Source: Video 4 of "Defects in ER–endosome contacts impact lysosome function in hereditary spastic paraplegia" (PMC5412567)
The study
The authors use cultured cells, mouse models and patient-derived cells to study the microtubule-severing enzyme spastin and its binding partner IST1, an ESCRT protein found on endosomes, and ask what they do in endosomal tubule behaviour and membrane traffic.

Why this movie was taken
It compares living human MRC5 fibroblasts with and without IST1. Left panel: mock-transfected control cell. Right panel: cell depleted of IST1 by siRNA (IST1 KD). Both stably express GFP-SNX1 (shown in white on black), a marker of endosomes and the tubules that extend from them. The inset at the lower right of each panel appears to be an enlargement of the small boxed region. Spinning-disk confocal imaging, 400 ms exposure per frame, taken continuously; the printed clock runs from 0 to 59.60 s over about 150 frames, so about 0.4 s apart. Scale bar 10 µm.

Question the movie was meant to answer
How do GFP-SNX1 endosomal tubules behave over time, how long do they last and what becomes of them, in a control cell and in a cell depleted of IST1?

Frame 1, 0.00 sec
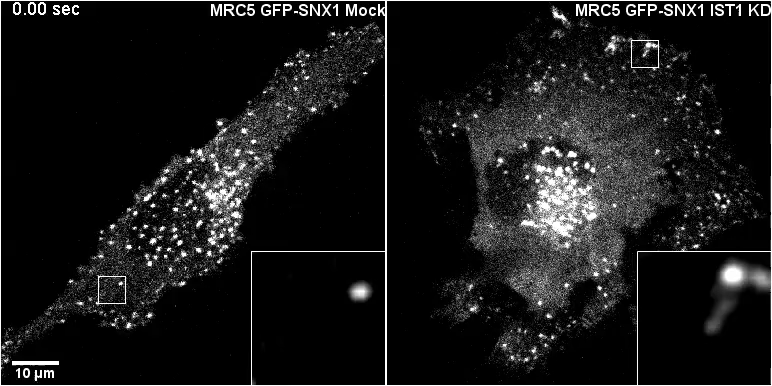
Early endosomes in these fibroblasts sort incoming cargo: receptors bound for degradation stay in the rounded vacuole, while those to be recycled to the surface or returned to the Golgi leave in thin membrane tubules. SNX1, a BAR-domain sorting nexin, binds endosomal phosphoinositides and helps curve the membrane into tubules, so GFP-SNX1 marks both vacuole and tubule, over a haze that is probably the unbound cytosolic pool. Microtubule motors pull on the tubules, which must then be cut free to become carriers. IST1, an ESCRT-III-family protein, recruits spastin, which severs microtubules, so the pair could couple scission to the local cytoskeleton. If IST1 promotes scission, tubules lacking it should persist and lengthen instead of detaching.

At the start, both cells hold many SNX1 endosomes, crowded beside the nucleus, where microtubule minus ends usually gather, and scattered toward the edges. The enlarged control endosome is a compact round body with no resolvable tubule. The one in the IST1-depleted cell, near the cell margin, already carries a dimmer tubule a few times longer than it is wide, and a second SNX1-positive element adjoins it, either another tubule or a neighbouring endosome. One frame cannot show whether this tubule is long-lived or newly formed.

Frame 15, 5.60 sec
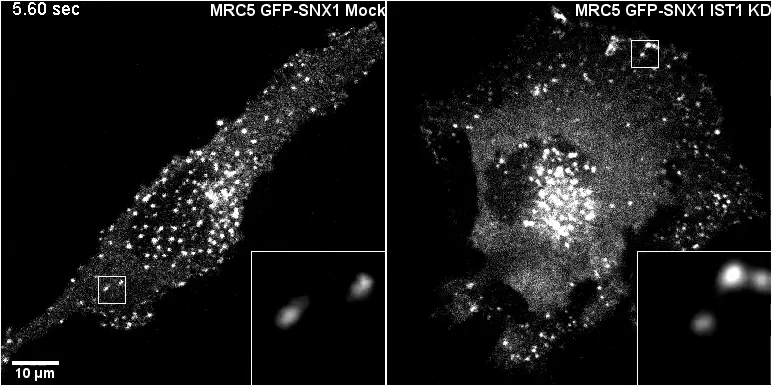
The tubule of the IST1-depleted endosome is remodelled rather than simply extended. It keeps its length for about the first second, then shortens and thickens against the vacuole, as if pull at its tip had eased. By 4.8 s its SNX1 has gathered into a rounded end on a thin, faint neck, and at 5.60 s that end sits about 2 µm from the vacuole with no visible link. Motor tension and membrane thinning could have drawn out the neck until it broke. Either scission can occur with little IST1, since knockdown may be incomplete and other factors can cut membrane, or a tether too thin or SNX1-poor to detect remains; reconnection would favour the tether.

In the control, a second SNX1 element appears faintly from about 2 s, already apart from the first endosome, and brightens. It therefore probably moved into focus or recruited SNX1, rather than being cut from its neighbour. Both elements are slightly elongated at 5.60 s, possibly the start of tubulation.

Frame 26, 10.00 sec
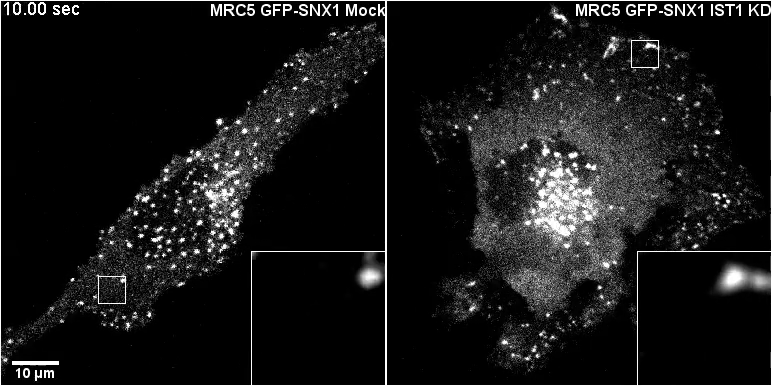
The IST1-depleted endosome has very probably released its tubule as a carrier. The rounded end moves steadily away toward the cell interior at roughly 1.5–2 µm/s, leaving the enlarged region by 7.6 s without recoiling or reconnecting. That weakens the tether explanation and shows that depletion does not block every scission. The speed and direction suggest dynein-driven transport. The parent vacuole stays put with its adjoining element and keeps a short taper on the side the carrier left, which has not grown by 10.00 s.

In the control, the second SNX1 body runs through a fast tubule cycle. It stretches toward the nucleus to just over 2 µm by 6.0 s, and by 6.4 s a small spot remains near its old position while an elongated, two-lobed piece lies about 2.4 µm nearer the nucleus. The two pieces together hold about the same SNX1 signal as the stretched body, so it probably divided, roughly 1 s after it began to stretch. The carrier meets the first endosome by 6.8 s, and a faint elongated body just beyond that endosome at 7.6–8.8 s is probably the carrier after passing it. The spot left behind is lost from view. A small body also joins the first endosome's outer side at 7.6–8.0 s and is absorbed by 8.8 s, either an arriving vesicle or a tubule that briefly formed and retracted.

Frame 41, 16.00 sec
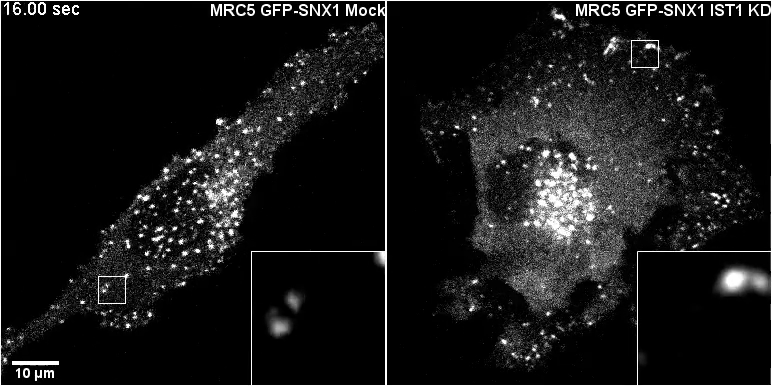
The control cell keeps moving small SNX1 carriers past its endosomes. Around 9.6–10.0 s a faint body just beyond the first endosome merges with it and the joint signal rises by more than half. A broad extension shows on the outer side at 10.4 s, and by 10.8 s a separate body lies about 1.4 µm away. A carrier passing by, perhaps the earlier one reversing, fits better than a bud cut from this endosome, although an exchange of membrane while they touched cannot be excluded. The body travels away from the nucleus at about 1 µm/s, then nearly stops by 14.0 s, as if a motor, probably kinesin, detached or stalled. By 16.00 s a second body lies about 1.2 µm farther out. The pair holds more than twice the SNX1 signal of the single body just before, so another carrier probably arrived or came into focus, rather than one body dividing. The first endosome has meanwhile drifted toward the nucleus, to the edge of the enlarged region.

In the IST1-depleted cell, the vacuole's short taper persists to 16.00 s without growing into a tubule, and the adjoining element stays in place, touching or unresolved. A neighbouring endosome near the same margin behaves differently. It slowly draws a tubule toward the cell interior, then loses about 2 µm of it within a second near 13.4 s, with no carrier in view, so retraction is likelier than cutting.

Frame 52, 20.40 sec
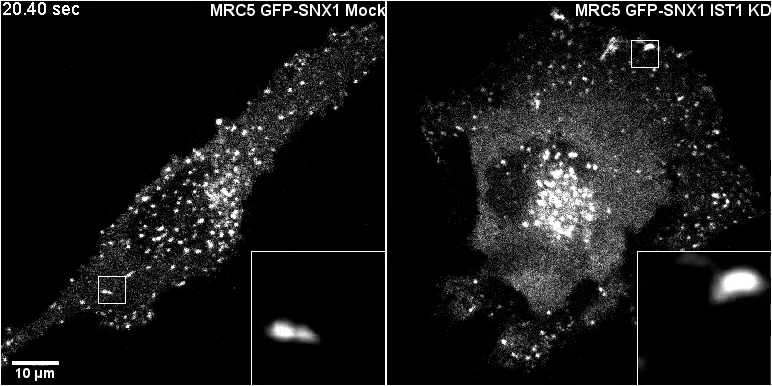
Both cells are now extending membrane from endosomes. In the control, the two bodies seen at 16.00 s bridge at 16.4 s and become one brighter body by 16.8 s. Its SNX1 signal is more than three times that of the single body at 15.6 s and stays high, so two carriers probably fused. This endosome is then elongated (17.6 s), more compact (18.4–18.8 s) and elongated again (19.6 s). By 20.40 s it carries a dimmer, tapering extension of about 1 µm, probably a young tubule coated with SNX1 and pulled by a motor. It is still attached. The first control endosome, now just outside the enlarged region, begins its own tubule toward the nucleus at about 20.0 s.

In the IST1-depleted cell, the vacuole and its adjoining element become one brighter, elongated body by 18.4 s, suggesting fusion or collapse of a short tubule, although closer alignment could look the same. From about 17.6 s a thin, faint process leaves its opposite side, reaching roughly 2 µm by 20.40 s. The faint link favours a new tubule over a passing vesicle, so tubulation does recur here.

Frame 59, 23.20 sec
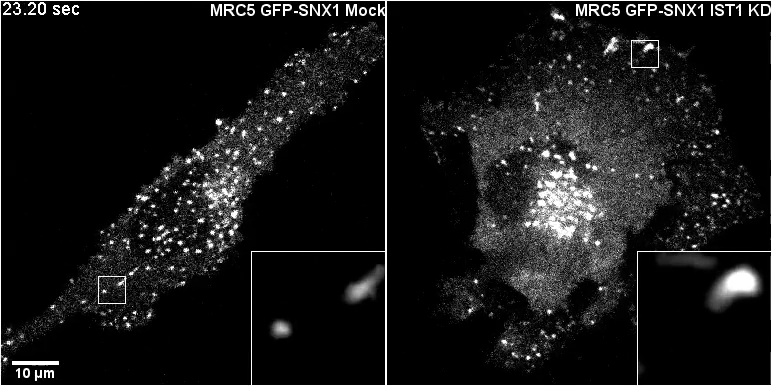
The enlarged control endosome completes a tubule cycle, and this is the clearest scission so far. Its extension lengthens and fades at 20.80 s as SNX1 spreads along it. By 21.60 s vacuole and tubule span about 3 µm, joined by a narrowed waist, which suggests tension and membrane constriction. By 22.0 s the tubule is free, a rod-shaped carrier separated from a smaller, rounded vacuole that stays behind. From visible extension to release takes about 2 s. The carrier takes about 60% of the SNX1 signal and leaves toward the cell centre at roughly 2 µm/s at first, then about 1 µm/s, probably drawn by dynein. Just ahead of it, the first control endosome still holds its own tubule, so that structure reaches about 2.5 µm without having released anything.

In the IST1-depleted cell, the vacuole stays in place, and the thin process beside it lengthens to about 2.5 µm without moving off. Their link is no longer resolved, so this process may be a tubule with a fine neck or a separate one lying alongside, making the earlier attachment less certain. The vacuole's inward taper lengthens slightly without release. The neighbouring endosome's regrown tubule shortens abruptly again at about 22.6 s, still with no carrier seen.

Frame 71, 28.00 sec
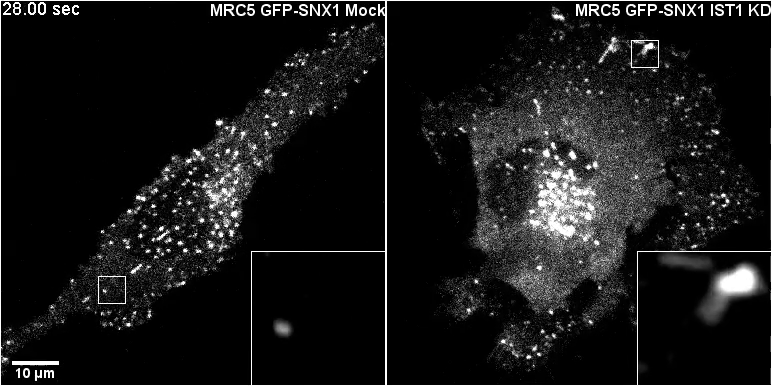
The IST1-depleted cell keeps extending membrane without visible release. The vacuole's inward taper grows by about 26–28 s into a distinct tubule roughly 1.5 µm long, still broadly joined at its base. The thin process on its other side shortens near 24.8 s, then lengthens again and reaches close to the vacuole around 25.6–26.4 s. This supports an attached tubule with a faint neck, although an unresolved gap remains possible. The neighbouring endosome regrows its tubule at roughly 0.3–0.4 µm/s, to about 4 µm beyond its body by 28.00 s. Inward motor pull, probably by dynein, therefore seems intact while cutting lags, as expected if IST1 promotes scission.

In the control, the carrier runs into the rear of the first endosome, which already bears a tubule pointing toward the nucleus, and touches it by 24.8 s. Their signals add, the combined structure staying about 1.6 times as bright as the endosome alone with no carrier emerging, so the carrier probably fused there or is docked too closely to resolve. That endosome's tubule has now lasted about 8 s without release, so not every control tubule is cut promptly. The carrier's parent vacuole stays small, round and dim, with no new tubule.

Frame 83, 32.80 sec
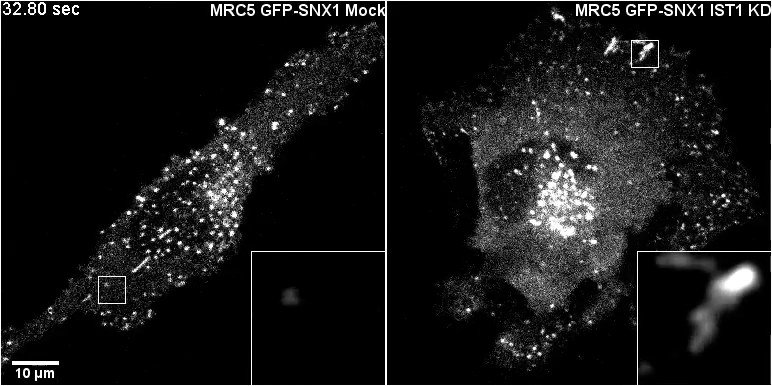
Without IST1, the enlarged endosome keeps drawing out its tubule and still fails to release it. The tubule grows toward the cell interior from about 1.5 to 2.5–3 µm, mostly by 32.0 s, and becomes uneven and kinked at 32.80 s without losing contact with the vacuole. At a net 0.3 µm/s or less, growth is much slower than the earlier carriers moved, so motor pull is probably working against membrane tension. The kink could mean eased tension or a bend along the track. The separate process persists, still without a resolved link. The neighbouring endosome's long tubule collapses within one or two frames at about 29.2 s, regrows, and collapses again at about 32.4 s, with no visible carrier and most of its signal kept near the body, so retraction is likelier than cutting.

In the control, the small vacuole drifts about 1.5 µm and dims, by losing SNX1 or leaving focus, and grows no tubule. The first endosome, with the carrier's membrane probably added, lengthens to about 5 µm and has held a tubule for nearly 13 s. Control cells can therefore bear tubules as long, and nearly as long-lived, as those in the depleted cell; what becomes of them matters more than length alone.

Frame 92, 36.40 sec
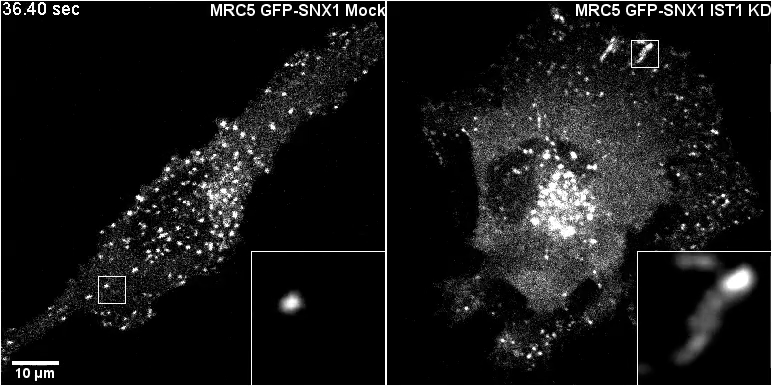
The control cell now cuts its long tubule. The first endosome's 5 µm tubule shortens to about 4 µm at 33.2 s and loses some signal as an elongated SNX1 body appears just beyond its tip, so a tip piece may have been shed. A region near the base then thins at 35.2 s, is faint at 35.6 s and is empty by 36.0 s. The distal piece moves off toward the nucleus, and the body left behind is compact with about half its former signal. This is a scission near the base, about 16 s after the tubule appeared and 11 s after the carrier joined it. The small enlarged vacuole brightens in place but stays compact, so its earlier dimming was reversible, either through SNX1 rebinding or return to focus.

Without IST1, the enlarged endosome's tubule keeps growing and remains uncut, at least 8 s after it became distinct. From 33.6 to 34.4 s its outer half is broad and irregular, then by 36.0 s it is slimmer and smoother, reaching about 3.5 µm toward the cell interior. Slack membrane or a side bulge was probably drawn out by renewed motor pull. Its base stays joined to the vacuole. The separate process shortens slightly with its link unresolved. The neighbouring endosome re-extends its tubule to about 3.5 µm beyond its body, which supports repeated extension and retraction rather than release.

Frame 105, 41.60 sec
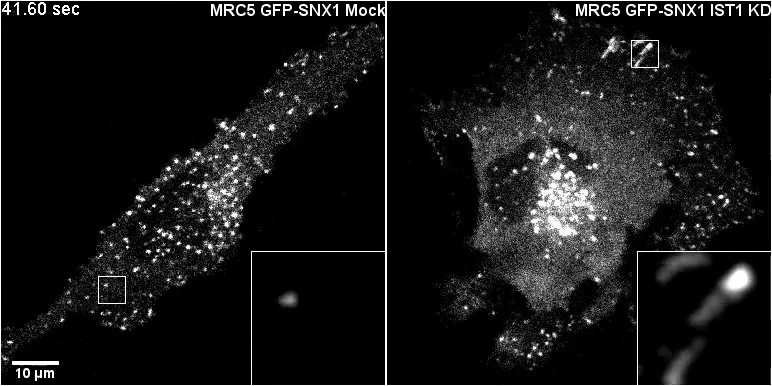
The IST1-depleted endosome finally lets go of part of its tubule, and the cut comes midway along it rather than at its base. SNX1-rich membrane bulges sideways from the middle by 38.0–39.2 s. That region then kinks and narrows at 40.0 s and is only a fine bridge at 40.8 s. By 41.60 s a gap divides a stub still on the vacuole from a distal piece shifting toward the cell interior. Motor pull probably thinned a weak point until it broke, through residual IST1 or another scission factor, although an SNX1-poor thread could remain. The tubule lasted roughly 13–15 s once distinct. That is far longer than the 1–2 s of the two enlarged control cycles, but no longer than the control tubule cut at 36.0 s, so this event alone does not show delay; it does show that scission is not abolished. The neighbouring endosome's tubule collapses at about 37.0 s and has regrown by 41.60 s.

In the control, the vacuole stays compact and dims. A small SNX1 carrier enters from the cell periphery at about 38.4 s, skirts the vacuole without touching it and leaves toward the nucleus by 40.8 s, at about 1.3 µm/s, joining a second faint body on the way. These are passing carriers, not buds from the vacuole.

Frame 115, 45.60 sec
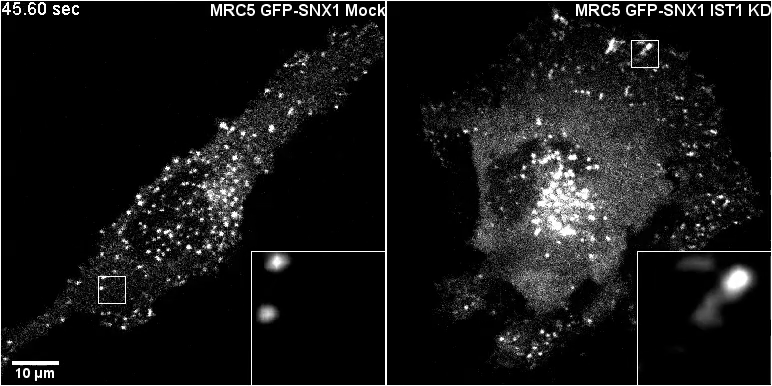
The IST1-depleted endosome has now truly released its tubule. The distal piece moves off slowly at first, clears the enlarged region by about 43.6 s, then runs toward the cell interior at close to 2 µm/s as a short rod. Its steady departure argues against a remaining thread and suggests dynein took over once the load was cut. The stub, about 1.5–2 µm long, stays broadly joined to the vacuole with an uneven tip, so the vacuole keeps part of the tubule a basal cut would have released. The neighbouring endosome's long tubule collapses at about 42.0 s with no visible carrier, again favouring retraction, and has not regrown by 45.60 s. The separate process shortens and dims.

In the control, the vacuole stays compact and drifts outward by about 1 µm. A second SNX1 endosome approaches from the cell periphery from about 43.2 s, passes close beside the vacuole at 44.4 s and continues toward the nucleus, leaving the two about 2 µm apart. It was already separate before they met, so this is a passing endosome rather than fission.

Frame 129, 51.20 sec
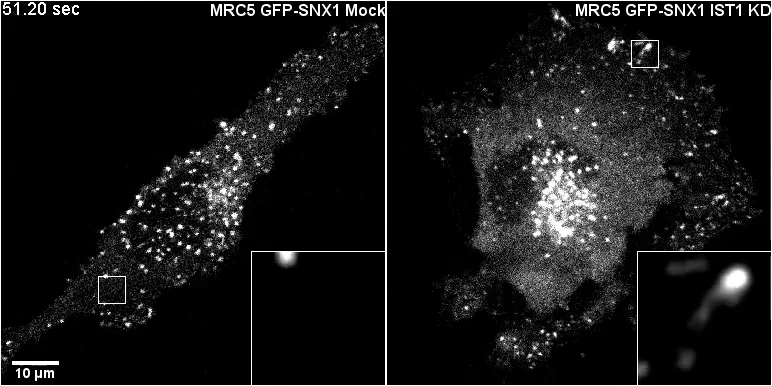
The stub left on the IST1-depleted endosome has regrown and perhaps been cut again, so one long-lived tubule may shed pieces from its far end while its base stays joined to the vacuole. The stub lengthens from roughly 2 to nearly 3 µm by 48.4 s, broadens at its tip around 49.2 s, then is drawn out to about 4 µm by 50.40 s with a thin region before a hooked end. By 50.8 s a gap separates a short distal piece from the tapered tubule, and the piece is still in the same place at 51.20 s. Motor pull on a thinned region could explain this. However, a faint SNX1 spot already sat near there before the tip arrived, so the tip may have touched and fed a small stationary endosome, or a thread may remain. My earlier 13–15 s measured time to first release only; the basal part has now stayed uncut for about 23 s. The separate process persists, and the neighbouring endosome's tubule shortens further without regrowing.

In the control, the vacuole shifts slightly, dims at 46.4 s and is gone by 47.2 s, through SNX1 loss or leaving focus. The second endosome stays compact near the edge of the enlarged region, without a tubule.

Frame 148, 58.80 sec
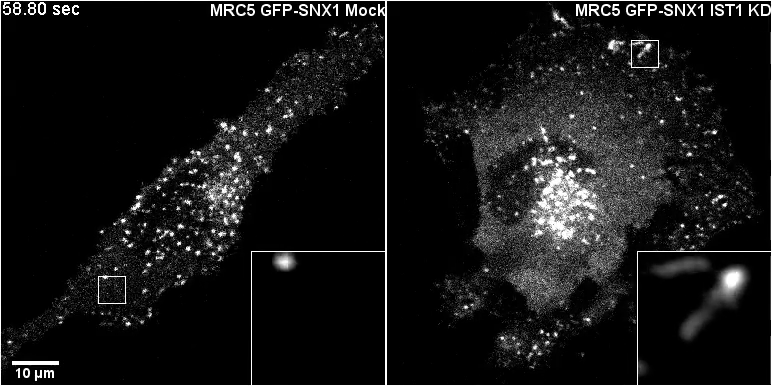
The IST1-depleted endosome still holds its tubule at the base, about 31 s after it became distinct. The enlarged control cycles took 1–2 s from visible extension to release, and the control tubule cut at 36.0 s took about 16 s. The distal piece is almost gone by 52.0 s, and the tubule tip is splayed at 52.40 s. Either the piece was carried off, or it was pulled back along an unseen thread and its membrane briefly swelled the tip, or it dimmed in place, since a faint spot returns there at 52.8 s. The second cut therefore remains uncertain. The tubule smooths by 53.6 s and slowly regrows from about 2.7 to 3.1 µm, probably because motor pull only slightly exceeds membrane tension.

The separate process becomes beaded at 55.2–56.4 s, then is continuous again and longer, about 2.5 µm, by 58.80 s. It may have thinned without being cut, or SNX1 may simply have redistributed, or two pieces may have rejoined.

In the control, the endosome shifts slightly and stays compact, with no new tubule cycle to compare. With so few tubules followed, and a wide spread among the control ones, the contrast is compatible with delayed scission without IST1 but cannot establish it.

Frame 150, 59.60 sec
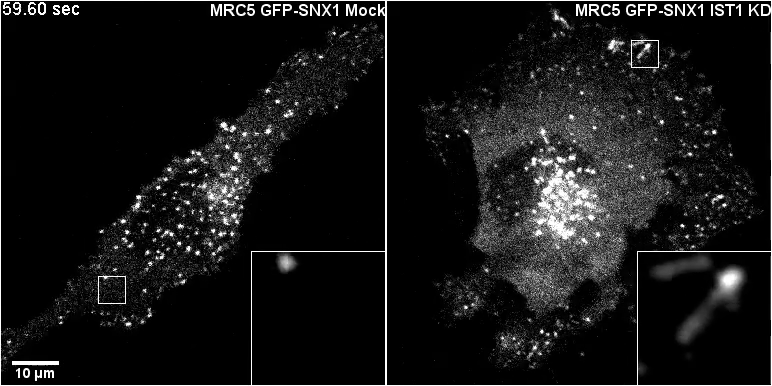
The IST1-depleted endosome ends the recording with its tubule still uncut at the base. The tubule stays about 3 µm long, pointing toward the cell interior and continuous with the vacuole, so motor pull and membrane tension are probably close to balanced. The small shoulder beside its base comes and goes and is not clear evidence of another tubule. The separate process persists without a resolved link to the vacuole. In the control, the endosome stays compact and grows no tubule.

The basal tubule has therefore lasted about 32 s, and this is a minimum because the movie stops before its fate is known. Over the minute, the depleted endosome could extend, retract and sometimes release membrane, so motor pull and some cutting activity remained. What it did not show after the first few seconds was a cut near the base, whereas the followed control tubules were released there after about 1, 2 and 16 s. That fits IST1 promoting timely scission, perhaps through spastin, though the sample is small and spastin and microtubules are not visible here.

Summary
Early endosomes send recycling and Golgi-bound cargo into SNX1-coated tubules. Motors pull these along microtubules until scission frees them as carriers. IST1 works with spastin at ER–endosome contacts where tubules are cut (PMC7320071).

In the control cell, three tubules end in release. One body stretches and divides within about 1 s (6.4 s). The enlarged endosome extends a tubule from about 20.0 s and frees a rod-shaped carrier by 22.0 s, which leaves toward the cell centre at 1–2 µm/s. That carrier reaches another endosome by 24.8 s, one already bearing a tubule since about 20.0 s, and probably fuses with it. This tubule grows to about 5 µm, then is cut near its base at 35.6–36.0 s.

The IST1-depleted endosome very probably releases a tubule already present at the start, by about 5.2 s. A new tubule is distinct by 26–28 s and grows to about 3.5 µm by 36.0 s. It breaks midway at 40.8–41.6 s, and the distal piece moves inward. The basal part regrows, may shed or reabsorb a tip around 51–52 s, and is still attached at 59.60 s. A neighbouring endosome's long tubule extends and collapses six times (near 13, 23, 29, 32, 37 and 42 s) without visible release.

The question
Partly answered. In the control, tubules last about 1, 2 and 16 s, and each leaves a compact body and a carrier moving toward the nucleus. Without IST1, the followed tubule loses no piece for 13–15 s, then only its distal part, while its base lasts at least 32 s (distinct by 28.00 s, attached at 59.60 s), and its neighbour retracts rather than releasing. This fits delayed or failed basal scission, not abolished scission. However, few tubules are followed, an early release occurred despite depletion, and the control lifetimes spread widely; a mock cell in the paper's Video 1 also holds a tubule for about 12 s before release. The movie illustrates the difference but cannot establish its frequency, and it shows neither spastin nor microtubules.

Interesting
1. The depleted tubule breaks midway (40.0–41.6 s) and its stub regrows, whereas the control cuts at 22.0 and 36.0 s lie near the base. IST1 might help place the cut as well as time it. Confidence is low, from one clear depleted event; map cut positions across many tubules, with and without siRNA-resistant IST1.

2. The neighbouring depleted endosome's tubule shows a sawtooth: slow extension at roughly 0.3 µm/s, then loss of about 1–2 µm within a second, six times. Uncut tubules may build tension until motors detach or the track is lost. Retraction is fairly likely, its cause uncertain; image microtubules alongside SNX1 and inhibit dynein acutely.

3. The control carrier meets an endosome that already has a tubule (24.8 s); the signals add, the tubule then reaches about 5 µm, and it is cut 11 s later. A carrier may thus fuse with another endosome on its way and feed its tubule. Fusion is probable but close docking is not excluded; photoactivate SNX1 on one endosome, follow a cargo in a second channel, and use fast volumetric imaging.

